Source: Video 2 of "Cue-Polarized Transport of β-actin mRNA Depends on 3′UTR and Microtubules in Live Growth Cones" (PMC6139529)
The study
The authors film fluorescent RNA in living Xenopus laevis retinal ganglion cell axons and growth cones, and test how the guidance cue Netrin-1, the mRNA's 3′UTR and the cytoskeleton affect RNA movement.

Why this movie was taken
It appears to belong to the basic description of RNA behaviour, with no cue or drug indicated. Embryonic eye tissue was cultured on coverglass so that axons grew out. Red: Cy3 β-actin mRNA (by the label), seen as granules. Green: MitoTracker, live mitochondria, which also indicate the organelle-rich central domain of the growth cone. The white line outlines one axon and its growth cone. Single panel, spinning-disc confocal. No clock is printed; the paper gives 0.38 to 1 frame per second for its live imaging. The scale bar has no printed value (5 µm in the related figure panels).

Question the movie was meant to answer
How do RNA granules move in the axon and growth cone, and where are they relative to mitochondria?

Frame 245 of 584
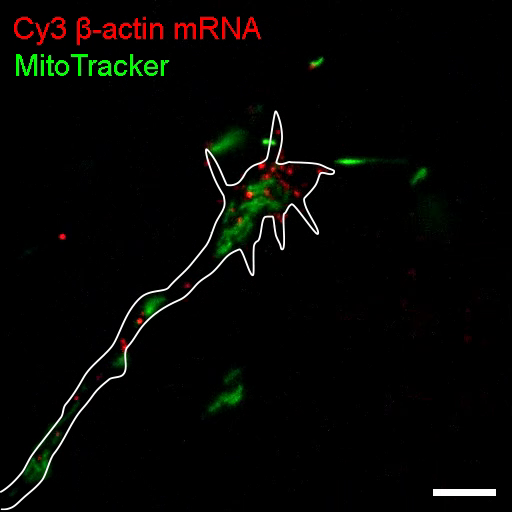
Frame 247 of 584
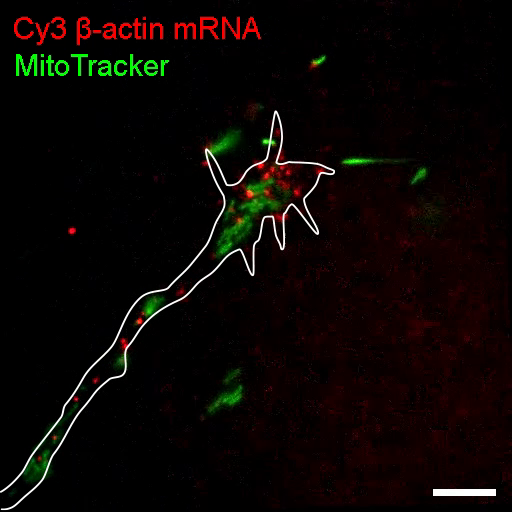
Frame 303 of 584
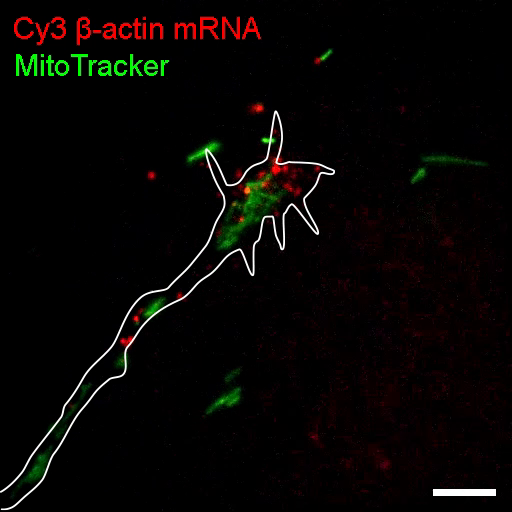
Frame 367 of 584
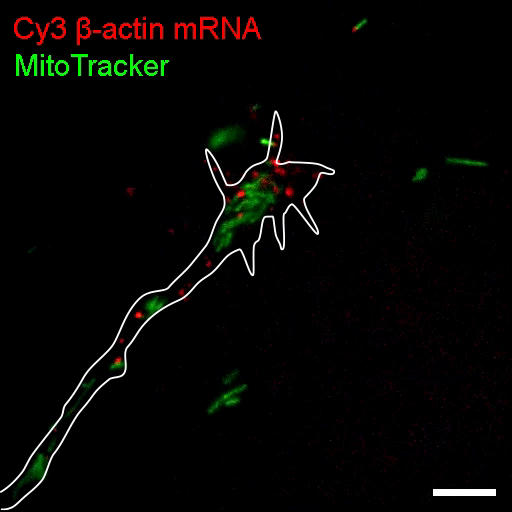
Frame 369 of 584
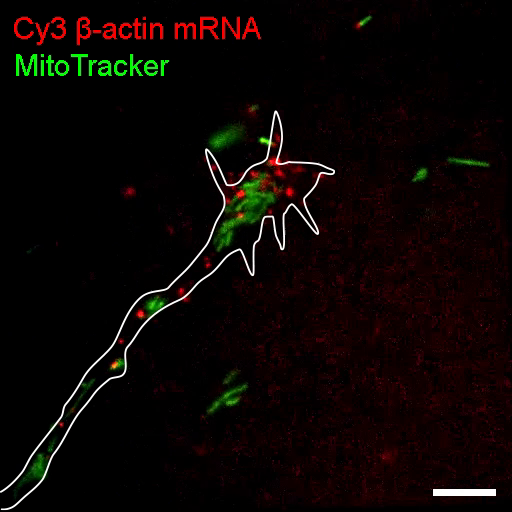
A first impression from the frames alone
One RNA granule stays at a mitochondrion's rear tip through pauses and advances, so hitchhiking is possible. Seen: a granule lies at the end of the mitochondrion facing the growth cone in sheets from about frame 233 to 449, and the notes record constant spacing during several advances until the pair leaves the field. This may start earlier than the summary states (frame 303). A faster granule overtakes the pair without an obvious lasting change. Established: in retinal axons RNA granules associate with late endosomes that can pause at mitochondria (cited in the summary). Inference: a direct or endosome-mediated tether would explain a fixed end position through stop-and-go motion better than two independent motors, but a shared track, motion of the process itself or an identity swap during overtaking could mimic it.

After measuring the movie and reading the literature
RNA granule rides behind a moving mitochondrion
In one pair in one film of living frog retinal axons, an RNA granule stays at the back end of a moving mitochondrion for more than three minutes and about 6.5 micrometres, although earlier in the same film granules and this mitochondrion came apart; what holds them together was not tested.

The mechanism is untested: this movie carries no endosome label and no block of mitochondrial transport, and I ran no randomised-pair null. What is seen is one pair in one process. In frames 246-450 a red RNA granule sits 2.1 +/- 1.1 px behind the rear edge of a short mitochondrion while the mitochondrion advances 83 px and the granule 79 px. With scale and clock inferred from Fig 1D, which shows this movie, that is about 0.17 µm of spacing over 6.5 µm and 3.4 minutes. Displacements match best at zero lag (r = 0.96 for five-frame steps). The observation is confirmed for 1 of 1 pair tracked.

Several measurements limit it. Without the fast run the correlation falls to 0.43 for single-frame steps and 0.78 for five-frame steps, and the spacing drifts from about -1.4 to -3.7 px. A second moving mitochondrion in the same stretch kept no granule (by eye). Before frame 226 at least two granules separated from this mitochondrion: one left backwards, and the mitochondrion moved past another and returned to it; a granule then lay over its body before the rear-tip phase. A permanent fixed tether is ruled out.

Simple artefacts are unlikely. The red tip lies where green is weak, while the red along the body is about what bleed-through gives. Other granules cross the pair at their own speeds and a spot in the line of the process stays put during and just after the run, so the process did not carry both. The dim granule is seen before and after a brighter one overtakes, though they merge for three frames.

I read this as a reversible contact that carried the granule, about 60% likely. Queueing on one track or a shared carrier remains possible, as does a contact made through an endosome. Which partner pulls is unknown.

In the two other RNA-mitochondria movies opened, RNA dwells at mitochondria in both, but a second long ride is clear in neither. The source paper's figures of RNA with mitochondria (Figs 1, 7, S3) and the text passages read describe no such ride; Fig 1D crops this process away.

The nearest paper opened, from the same laboratory, already reports RNA granules in retinal axons stopping on mitochondria, staying for over three minutes and moving synchronously with them (PMC5563073). Late endosomes with RNA docking on mitochondria (PMC6333918) and mRNA travelling with mitochondria (PMC9481926) are also published. What is left as new is one sequence of release, re-contact and trailing-tip ride, seen once. It is a measured example of known behaviour.

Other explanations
1. Independent motors, or a granule queued behind the mitochondrion on a shared track (about 18%). For: weak single-step correlation outside the run, earlier separation. Against: zero-lag match and kept offset through the 32 px run.
2. Both ride a third carrier, e.g. a common endosome or moving microtubule (about 15%). For: RNA-bearing late endosomes contact mitochondria in these axons (PMC6333918). Against only weakly: a faint red spot nearby moved just from -29 to -23 px at frames 364-410, then became too dim to follow. A local carrier cannot be excluded.
3. Movement of the whole process (about 3%). Against: other granules move at their own speeds; a spot further back stays at -113 to -115 px through frames 364-411 (later peaks at -119/-120 are noisy). Isolated mitochondrial cluster shifts about 1 px. Two drift regions gave exact zeros, possibly from overlay or compression, and are not relied on.
4. Bleed-through, registration or acquisition lag (about 3%). For: red along the body (about 25) is explained by bleed of roughly 15-20% (the reference mitochondrion had only 14 pixels). Against: the tip peak (98-121) lies where green is only 14-22, and red separates fully at 132-165.
5. Identity swap at overtaking (about 5%, not exclusive): would not remove co-movement after frame 328.

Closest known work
Nearest: PMC5563073 (Wong 2017, opened at passages), same laboratory, retinal axons in vivo, Cy5-UTP RNA + mito-GFP: granules "frequently visited and stopped on mitochondria, remaining juxtaposed for significant periods (>3 min), and exhibited synchronous movements indicative of close interactions". Same: cell type, labelled RNA, duration, synchronous movement. Differs: in vivo; no rear-tip position or step-by-step offset in the passages read. Left as new: only the release, re-contact and rear-tip sequence, seen once.
PMC6333918 (Cioni 2019, opened): Rab7a endosomes pause on mitochondria over 2 min; 35% of them adjacent to mitochondria, 80% of these with RNA. Docking, not long co-transport, is stressed.
PMC9481926 (Cohen 2022, opened): Cox7c mRNA moves with mitochondria in mouse motor axons; other mRNAs much less.
PMC10963278 (opened): Pink1 mRNA hitchhikes on mitochondria through SYNJ2BP/SYNJ2.
PMC6890474 (opened): RNA granules hitchhike on lysosomes through ANXA11.
PMC10477965 (search abstract only): review of mRNA co-shuttling with organelles.

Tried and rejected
First track started at the wrong place and returned nothing; redone. First bleed estimate had too few pixels or noisy slopes; redone on profiles. Two of three drift regions unusable. Constant association from frame 1 rejected: separation at 140-165. Search for a second travelling pair in Videos 9 and 10: none clear. Not run: randomised-pair null, tracking of all other granule-mitochondrion encounters; the tool calls were nearly used up. Cannot be run here: Rab7/LAMP1 label, blocking mitochondrial transport. No duplicate frames found; brightness steps seen at frames 18 and 51 lie before the ride, and those near 247 and 368 in the kymograph leave the paths continuous.

